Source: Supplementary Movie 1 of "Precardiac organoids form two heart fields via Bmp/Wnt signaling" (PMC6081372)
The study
The authors make three-dimensional spheroids from mouse embryonic stem cells, steer them towards heart progenitors with Activin A and Bmp4, and use fluorescent reporters to study how first and second heart field cells are specified. They also work with mouse embryos and human iPSCs.

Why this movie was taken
It is the live-imaging record of one differentiating spheroid from the Hcn4-GFP; Tbx1-Cre; Ai9 mouse line. Green is Hcn4-GFP, used as a first heart field reporter. Red is RFP, switched on permanently in cells that have expressed Tbx1-Cre and their descendants, used as a second heart field reporter. The frames show a single panel, with fluorescence laid over a transmitted-light view. The methods describe single spheroids in round-bottom low-attachment wells, imaged every hour for up to 96 h on a fluorescence microscope. The exact start time, the Activin A and Bmp4 doses for this spheroid and the scale are not given; no clock or scale bar is seen in the frames checked.

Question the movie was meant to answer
Do the two reporters become visible in a spheroid, and if so when, where, and how are they arranged relative to each other over time?

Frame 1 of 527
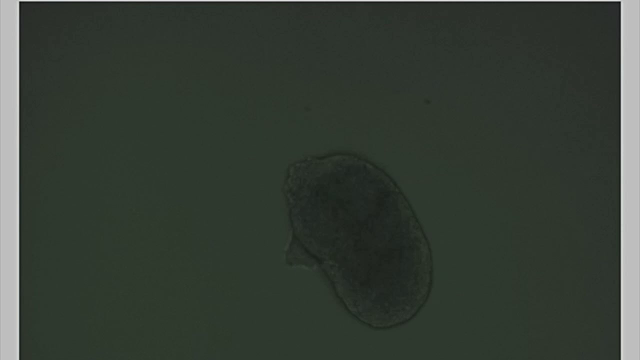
The spheroid is a self-organising aggregate of mouse embryonic stem cell derivatives, being steered by Activin A and Bmp4 through mesoderm towards heart progenitors. In the embryo, first heart field cells differentiate early and build mainly the left ventricle and parts of the atria, while second heart field cells stay proliferative longer and add the right ventricle and outflow tract. Hcn4, a pacemaker-channel gene, is switched on early in the first field, so Hcn4-GFP follows its current activity, with some lag and persistence of the protein. Tbx1 marks second field progenitors, particularly anterior ones, though also pharyngeal tissues; its Cre permanently unlocks RFP, so that signal records history and inheritance. The experiment asks whether both populations arise together without embryonic patterning, and whether they mix or segregate.

At this point the cells already cohere as one compact, elongated body with a mostly smooth boundary, an optically dense interior, a rougher end and a small attached flap of cells. Neither reporter stands out: the faint haze extends equally through the cell-free medium, so it is background. The cells have probably not yet accumulated detectable reporter, but mesoderm or early cardiac commitment could already be under way unseen.

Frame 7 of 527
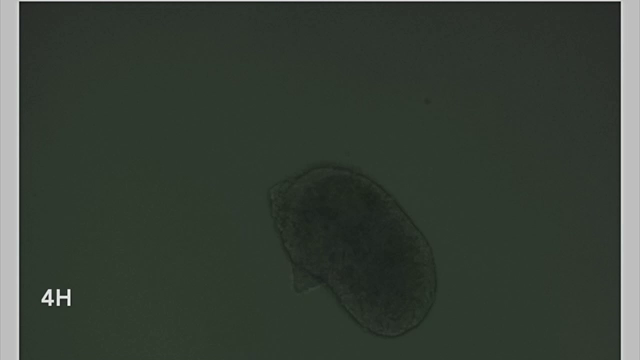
The spheroid is still in a reporter-silent phase. At the movie's own 4 h mark, whose starting point is not given, neither Hcn4-GFP nor RFP rises above the haze shared with the medium. This does not show that the cells are uncommitted: Hcn4 transcription must build up enough GFP, and Tbx1-Cre must first recombine the locus before RFP can accumulate, so both readouts lag behind the fate decisions.

The cells hold together as one tissue while the whole body shifts and turns slightly in its non-adhesive well, carrying the attached flap with it. Its rough end now looks rounder, with a paler rim around the dense interior and a small corner still protruding. Cell adhesion and cortical tension could be smoothing this surface, as in other aggregates, but a tilt of the freely floating spheroid could give the same outline, so growth or reshaping cannot be claimed yet.

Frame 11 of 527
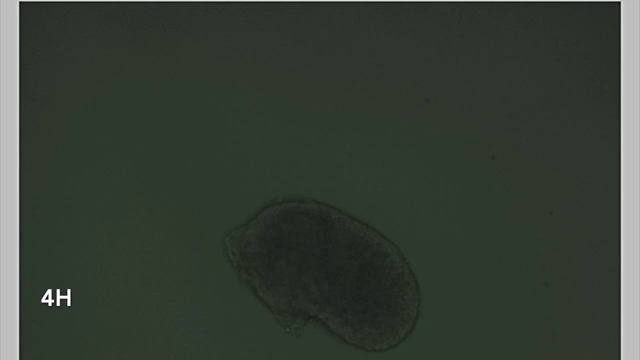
Both reporters remain silent: neither Hcn4-GFP nor RFP rises above the haze shared with the medium, so any heart-field commitment in these cells is still below detection.

What changed is the position of the tissue. Each image is held for about five frames, so the apparent single step separates two acquisitions, probably about an hour apart given the stated sampling. The spheroid turned by roughly 20° and shifted as a whole, in the same sense as the smaller turn before it, its dense core, pale rim and protruding corner moving together. This most simply fits passive turning of an unattached aggregate in its round-bottom well; a slow drift and a brief knock would look the same at this sampling, and cells crawling within the body would not turn it so coherently.

The attached flap, previously a sharp-edged triangle, now looks like a smaller, ragged clump beside a notch in the spheroid's flank. Its loosely held cells may be rounding up, shedding or being drawn into the main mass, but a new viewing angle could also explain this. The outline is about a tenth larger than at the start, a change small enough for tilt to account for.

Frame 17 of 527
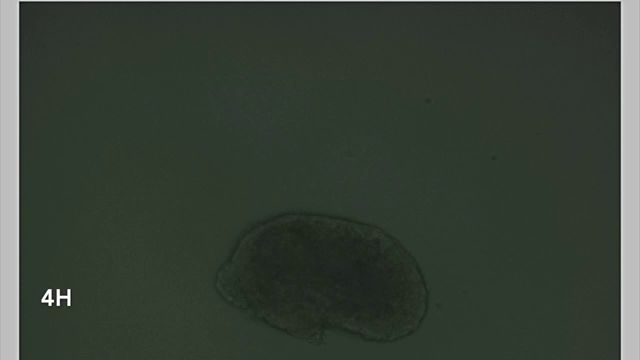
The spheroid is still reporter-silent: neither Hcn4-GFP nor RFP rises above the haze shared with the medium, so heart-field commitment remains undetectable rather than excluded. The tissue has turned again as one body by about another 20°, its long axis now lying flatter and the flap and notch moving with it. Successive turns in the same direction suggest slow, continued passive turning across acquisitions better than one isolated knock.

The angular corner at one end has become a blunter bulge, the flank notch looks shallower, and the flap is a small tuft. Continued cell–cell adhesion and cortical tension would probably pull protruding cells into the mass this way, although the changed tilt remains an alternative.

The spheroid is also gradually enlarging: its outline now covers about 15% more area than at the start and is about a tenth longer. Proliferation is the likeliest cause in a culture of this kind, but a flatter pose could contribute to a silhouette like this.

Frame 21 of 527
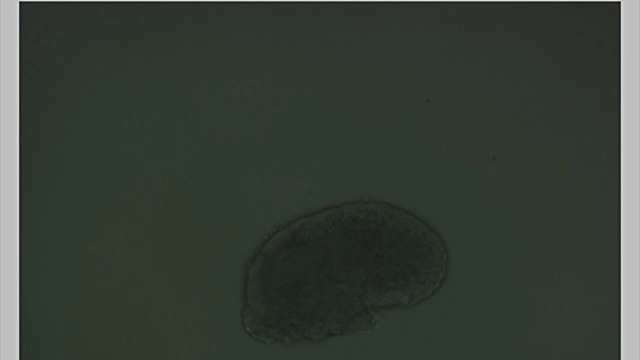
The spheroid is still a reporter-silent aggregate turning freely in its well: neither Hcn4-GFP nor RFP rises above the surrounding haze. Between one held image and the next, the whole body swung by nearly 30° in the same direction as before, carrying its long axis through the horizontal so that it now tilts the opposite way. Tissue and notch turned together, which again fits passive turning rather than cell migration.

The new view corrects my suggestion that the notch was filling in: it now cuts clearly into the flank, so its earlier shallowness was probably a matter of tilt. The cells beside it form a ragged shelf, and the lobe next to that looks paler than the dense core. This lobe is probably thinner or more loosely packed, perhaps material not yet fully compacted into the spheroid, but shedding cells could look similar.

The body keeps enlarging, its outline now about a fifth larger in area than at the start, with both length and width increased. Steady gain through several poses makes growth more likely than tilt alone. The 4 h label has faded after covering four images, as expected if it is a coarse time caption over roughly hourly acquisitions.

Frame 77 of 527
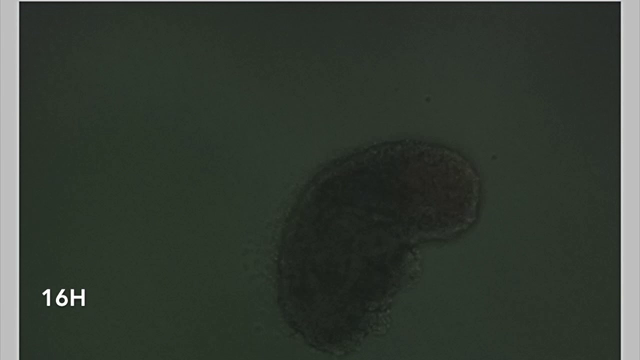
The first plausible sign of second heart field commitment is appearing: RFP is faintly rising inside the smooth, rounded lobe beyond the notch, while the rougher lobe stays dark. It was absent up to the 12 h label and appears with the first image under the 16 h label, then stays in that lobe through successive images as the tissue shifts, so it is unlikely to be flicker. Because Cre must first recombine the reporter and RFP must then mature, Tbx1-Cre was probably active there hours earlier. Local autofluorescence remains possible until the signal strengthens. Hcn4-GFP is still not separable from the haze.

The spheroid has also become longer and bean-shaped, its notch now a deep bend, and its outline covers about a quarter more area than when the 4 h label faded. Proliferation probably explains much of this, though tilt may contribute. Its surface is more granular, with loose cells or fragments along the outer flank, suggesting some shedding.

The labels advance by 4 h for every four new images, so each image stands for about an hour and about 12 h have passed since the 4 h label.

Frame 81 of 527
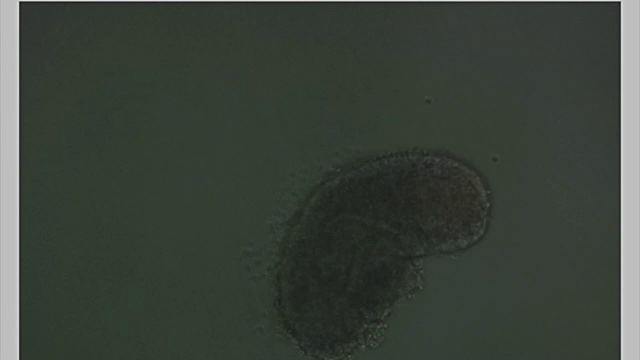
The second heart field signal looks maintained rather than spreading. RFP stays faint and confined to the smooth, rounded lobe after the next image replaces the last, and it travels with that lobe as it shifts. This supports a signal belonging to those cells, although autofluorescence of dense tissue is still possible. The whole field, including the cell-free medium, is brighter, so I would not read any rise or fall in RFP here. Hcn4-GFP remains inseparable from the haze.

The spheroid moved slightly while the specks nearby stayed almost still, so the tissue itself shifted. The rounded lobe moved most and the outer flank hardly at all, which could be slight tilting or a small change in the bend. A curved crease running inward from the notch is clearer, probably marking where the two lobes meet or fold. Loose cells or fragments now fringe more of the outer flank, consistent with continued shedding, though focus may contribute.

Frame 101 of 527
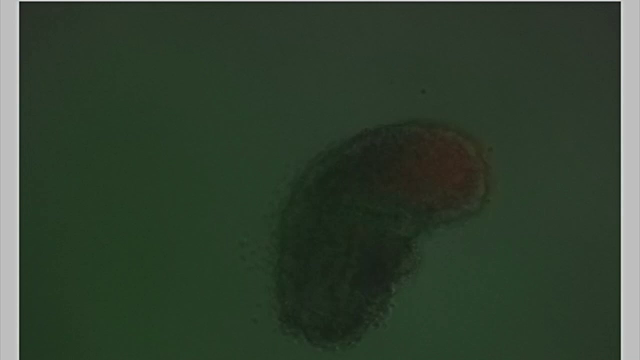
Second heart field commitment in the rounded lobe is now convincing. Around the 20 h label, RFP stands out clearly at that lobe's far end, fading toward the bend, while the equally dense other lobe stays dark. That contrast makes my earlier autofluorescence alternative unlikely. RFP is probably accumulating in cells where Tbx1-Cre has already recombined the reporter. However, most of the jump came in one image as the medium's haze also changed, so altered exposure or display may exaggerate its speed.

The labelled cells form one regional domain rather than scattered points. Local signalling could have switched on Tbx1-Cre in neighbours together, or a few recombined cells could have multiplied; single cells are not resolved, so these cannot be separated.

Hcn4-GFP is still not detectable: the stronger green-channel haze fills the medium and is no brighter over the tissue. The spheroid has shifted and its notch looks more open, perhaps through slight unbending, though tilt and softer focus could produce this.

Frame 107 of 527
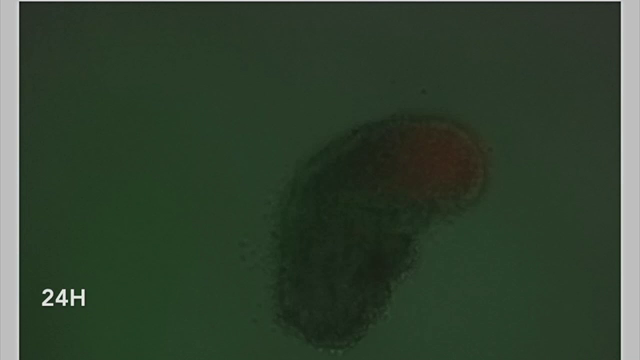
RFP-positive second heart field-lineage cells keep accumulating reporter in one regional domain at the far end of the rounded lobe as the movie reaches its 24 h label. Only one new image arrives in this interval, about an hour of culture, and in it RFP is about a fifth stronger over much the same area, without a matching rise in the medium's haze. The previous jump was therefore not a one-image flash. More protein per cell is the simplest reading on this timescale, though a change of focus could add to it. Since RFP marks past Tbx1-Cre activity and is inherited, the rise does not show that Tbx1 is still active.

The rounded lobe rises slightly and its rim and crease blur, while the rough lobe barely shifts. A small tilt or flexing at the bend could do this, as could refocusing, so a tighter-looking RFP core is not evidence of cells sorting together.

Hcn4-GFP remains inseparable from the medium's haze, about 8 h after RFP was first suspected. That does not establish that second field cells arose first, because GFP may be weak, delayed or masked by this background.

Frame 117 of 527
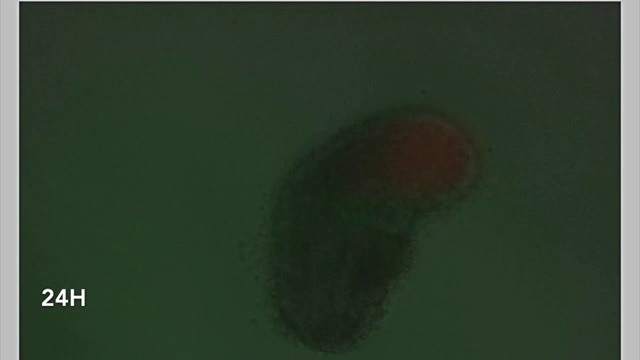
The RFP-positive second heart field-lineage cells are probably still accumulating reporter. Over two successive new images, RFP becomes a little stronger at the far end of the rounded lobe and its faint edge reaches slightly further toward the bend, although the medium's haze does not brighten. More protein per cell, newly recombined cells or division of labelled cells could each do this; refocusing of this thick tissue could also contribute. The rough lobe remains without RFP, so the regional bias persists.

A faint GFP-like patch now lies in the tissue just inside the notch, next to the RFP domain. It is the first hint of Hcn4-GFP with a location inside the spheroid, but it is no brighter than the medium and appears clearly only in the latest image. A thinner region letting haze through would look the same, so first heart field identity is not established.

The outer flank bulges slightly while the rounded lobe rises, consistent with minor growth, bending or tilt.

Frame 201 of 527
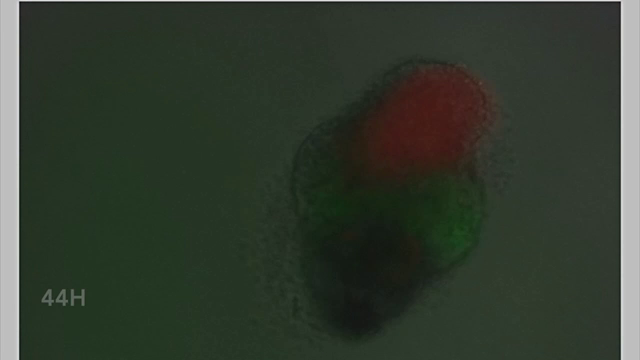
Both heart-field reporters are now on in neighbouring parts of one spheroid. A rounded bulge grows into the notch around the 28 h label, and by the 32 h label Hcn4-GFP in it is brighter than the medium, marking probable first heart field cells. GFP then strengthens there and spreads across the middle of the tissue by 40 h. This makes the faint patch seen near there at 24 h more likely to have been early GFP. RFP has roughly doubled in both strength and area and now occupies most of the smooth lobe, probably through reporter accumulation and growth of the Tbx1-Cre lineage.

The two domains abut with only a narrow blended zone, suggesting regional specification or sorting rather than random mixing; overlap in depth could also blur this border, and RFP overhangs the lobe's outer edge a little, so its overlay may be slightly displaced. The dense far end stays mostly without reporter, though faint RFP along its edge facing the bulge, visible from about 32 h, hints at a second small group.

The GFP-positive bulge probably grew out, though folding could contribute. More loose cells or debris surround the flank. The dimmer latest image also has less haze, so neither reporter need have fallen.

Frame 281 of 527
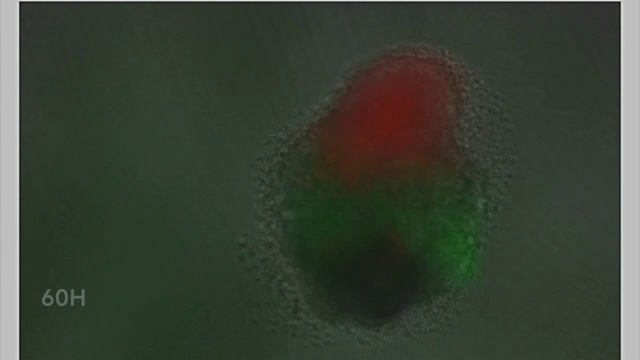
The two heart-field populations are holding separate territories. RFP strengthens mainly up to the 48 h label and then levels off, so the Tbx1-Cre lineage is probably near a plateau of reporter per cell in this view. I would not read its apparent spread toward the flank that lacked reporter at 44 h as growth or migration: around the 52 h label the whole RFP pattern, small patch included, steps sideways by about a fifth of its domain's width in one image, while Hcn4-GFP and the tissue outline stay put. That is a displaced RFP overlay being realigned. RFP lies better within the lobe afterwards, so earlier positions relative to GFP are less certain.

Hcn4-GFP now spans the middle of the spheroid and stays strongest in the bulge, where its speckled pattern suggests uneven expression among cells. The border is still short compared with either domain, though about a third broader than at 44 h, which fits regional territories with some mixing or overlap in depth. The dense end is still mostly dark, either uncommitted or screening its own fluorescence, and the small RFP patch at its edge persists.

The body looks broader and its dark end shorter, through compaction or tilt. Loose cells or debris now ring almost everything, including the formerly smooth RFP lobe, probably from shedding, though outward migration is possible. Hourly imaging could not resolve beating.

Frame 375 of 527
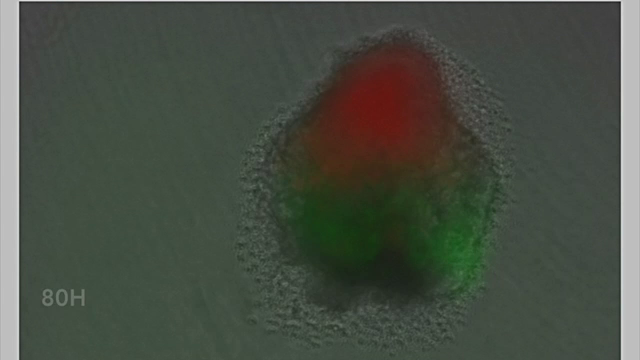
The two heart-field populations still hold opposite ends of the spheroid, while Hcn4-GFP builds up and their border becomes less sharp. GFP above the medium has risen by more than half since 60 h and now forms two lobes, the original bulge and a dimmer one on the opposite side, with the small RFP patch still between them. Continued Hcn4 activity, more expressing cells or loss of overlying dense tissue could each raise it.

By 80 h the Tbx1-Cre lineage fills a more tapered lobe, its RFP modestly brighter, and weaker RFP reaches down both flanks into a wider zone where it overlaps Hcn4-GFP. Labelled cells may be spreading or newly recombining there, and some cells could carry both reporters, but layers overlapping in depth would look the same. The uneven haze at 60 h limits comparison of brightness.

The dense end has shrunk and become ragged, while the halo of loose cells or debris beside it has thickened. Shedding or death of poorly supplied cells probably contributes, though compaction or tilt could too. GFP now extends into part of the former dark area, which suggests that some cells there were delayed or screened rather than excluded from first-field fate.

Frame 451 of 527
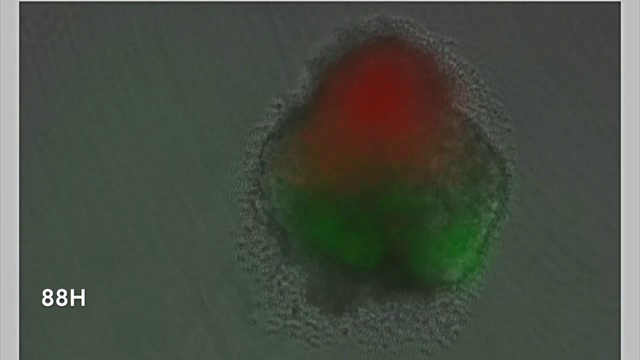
The two heart-field populations keep their opposite territories while the tissue between them swells and Hcn4-GFP continues to rise. From 80 h to 88 h, the RFP-positive lobe changes from tapered to a rounded dome, set off by shoulders that bulge sideways into the halo of loose cells. The halo's outer edge barely moves, so it narrows along the flanks. Tissue expansion explains this more simply than fresh shedding, although tilt could contribute. The shoulders are paler, with a sharp, smooth rim, so they are probably thinner or enclose some fluid; proliferation, fluid uptake or spreading could each produce them.

Hcn4-GFP now fills two rounder lobes of similar size, flanking a dark cleft, each about a fifth brighter above an unchanged medium, so first-field reporter is probably still accumulating. RFP does not brighten at its peak but covers about a tenth more area, and the blended zone has widened by about a fifth, still without proof of double-positive cells. The small RFP patch between the GFP lobes has partly faded, perhaps hidden by reshaping, since a recombined lineage does not lose its mark. The dense end remains a ragged, reporter-poor remnant.

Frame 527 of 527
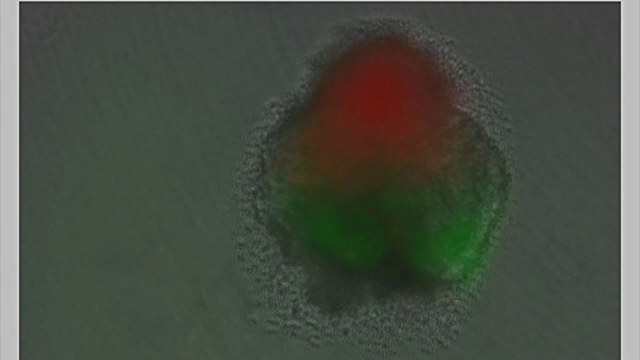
The two heart-field populations end the movie in the arrangement they held at 88 h, with the Tbx1-Cre lineage in the domed lobe, Hcn4-GFP in the two lobes opposite and a blended zone between them. Nearly all of this interval is one held image, so its stillness does not show that growth or differentiation has stopped. One further image arrives just before the end as the 88 h label fades; its slightly softer flank rim and GFP outlines are too small to count as reshaping, and neither reporter changes in strength. A weak RFP-like tint still lies between the GFP lobes, which fits my suggestion that the small patch there was hidden rather than lost.

Overall, one spheroid produced both reporter populations without an embryo around it and kept them regionally separate, with RFP detectable before GFP. GFP may have been masked by haze early on, so this need not be the order of commitment. Without cell tracking, local specification, sorting and clonal growth all remain possible.

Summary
Activin A and Bmp4 steer the spheroid's cells through mesoderm towards heart progenitors. Hcn4-GFP follows current first-field gene activity with some lag, whereas Tbx1-Cre permanently marks a second-field lineage with RFP. Times are on-screen labels with an unstated starting point; they advance 4 h for about every four new images.

Around 4 h the spheroid was reporter-silent, turning freely in one direction while its outline grew by about a fifth. By 16 h it had lengthened and bent, and faint RFP appeared in one smooth lobe, becoming convincing at about 20 h. A doubtful GFP patch appeared near the bend at 24 h; a bulge grew there from 28 h and Hcn4-GFP was clear in it by 32 h, beside the RFP domain. RFP rose until about 48 h, then nearly levelled, while GFP kept building through 88 h. Near frame 255 the whole RFP pattern stepped sideways while GFP and the tissue outline stayed put; that is a realigned overlay, neither cell movement nor sudden expression. The border blended progressively, and by 88 h RFP filled a dome opposite two GFP lobes. The remainder is one held image and a single further one, so later development is unknown.

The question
The movie answers this partly. Both reporters clearly become visible in one spheroid. RFP is suspected at about 16 h (frame 77) and convincing at about 20 h (frame 101); GFP is hinted at 24 h (frame 117) and clear by 32 h (about frame 148). They occupy neighbouring, largely separate regions (frames 201 and 281), keeping opposite territories while their border blends (frames 281 to 527). Positions of RFP relative to GFP before frame 255 carry an uncertainty of about a fifth of the RFP domain's width. Visible order need not be commitment order, because haze could hide early GFP and RFP records past Cre activity. One spheroid without cell tracking cannot show whether local specification, sorting or clonal growth made the pattern, or whether any cells carry both reporters.

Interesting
First, RFP began in the smooth lobe beyond the bend, so early shape and second-field bias may be linked, perhaps through local signalling or an asymmetric starting aggregate. The location is clear, but the link is speculative. Shape could be scored before RFP appears across many spheroids, alongside mesoderm reporters and Nodal or BMP activity imaging.

Second, Hcn4-GFP ended in two lobes flanking a reporter-poor cleft. I am confident of the pattern, less so that it is two populations; one domain may be folded or screened by dense tissue. Light-sheet imaging or cleared sections, with cell-death and cardiac markers, would distinguish these.

Third, the blended zone between domains widened steadily, to nearly twice its 44 h width by 88 h. It could contain mixed cells, a shared progenitor with both reporters, or only layers overlapping in depth; I am unsure which. Confocal imaging of single cells, sorting of double-positive cells for RNA sequencing, and sparse clonal labelling would test this.

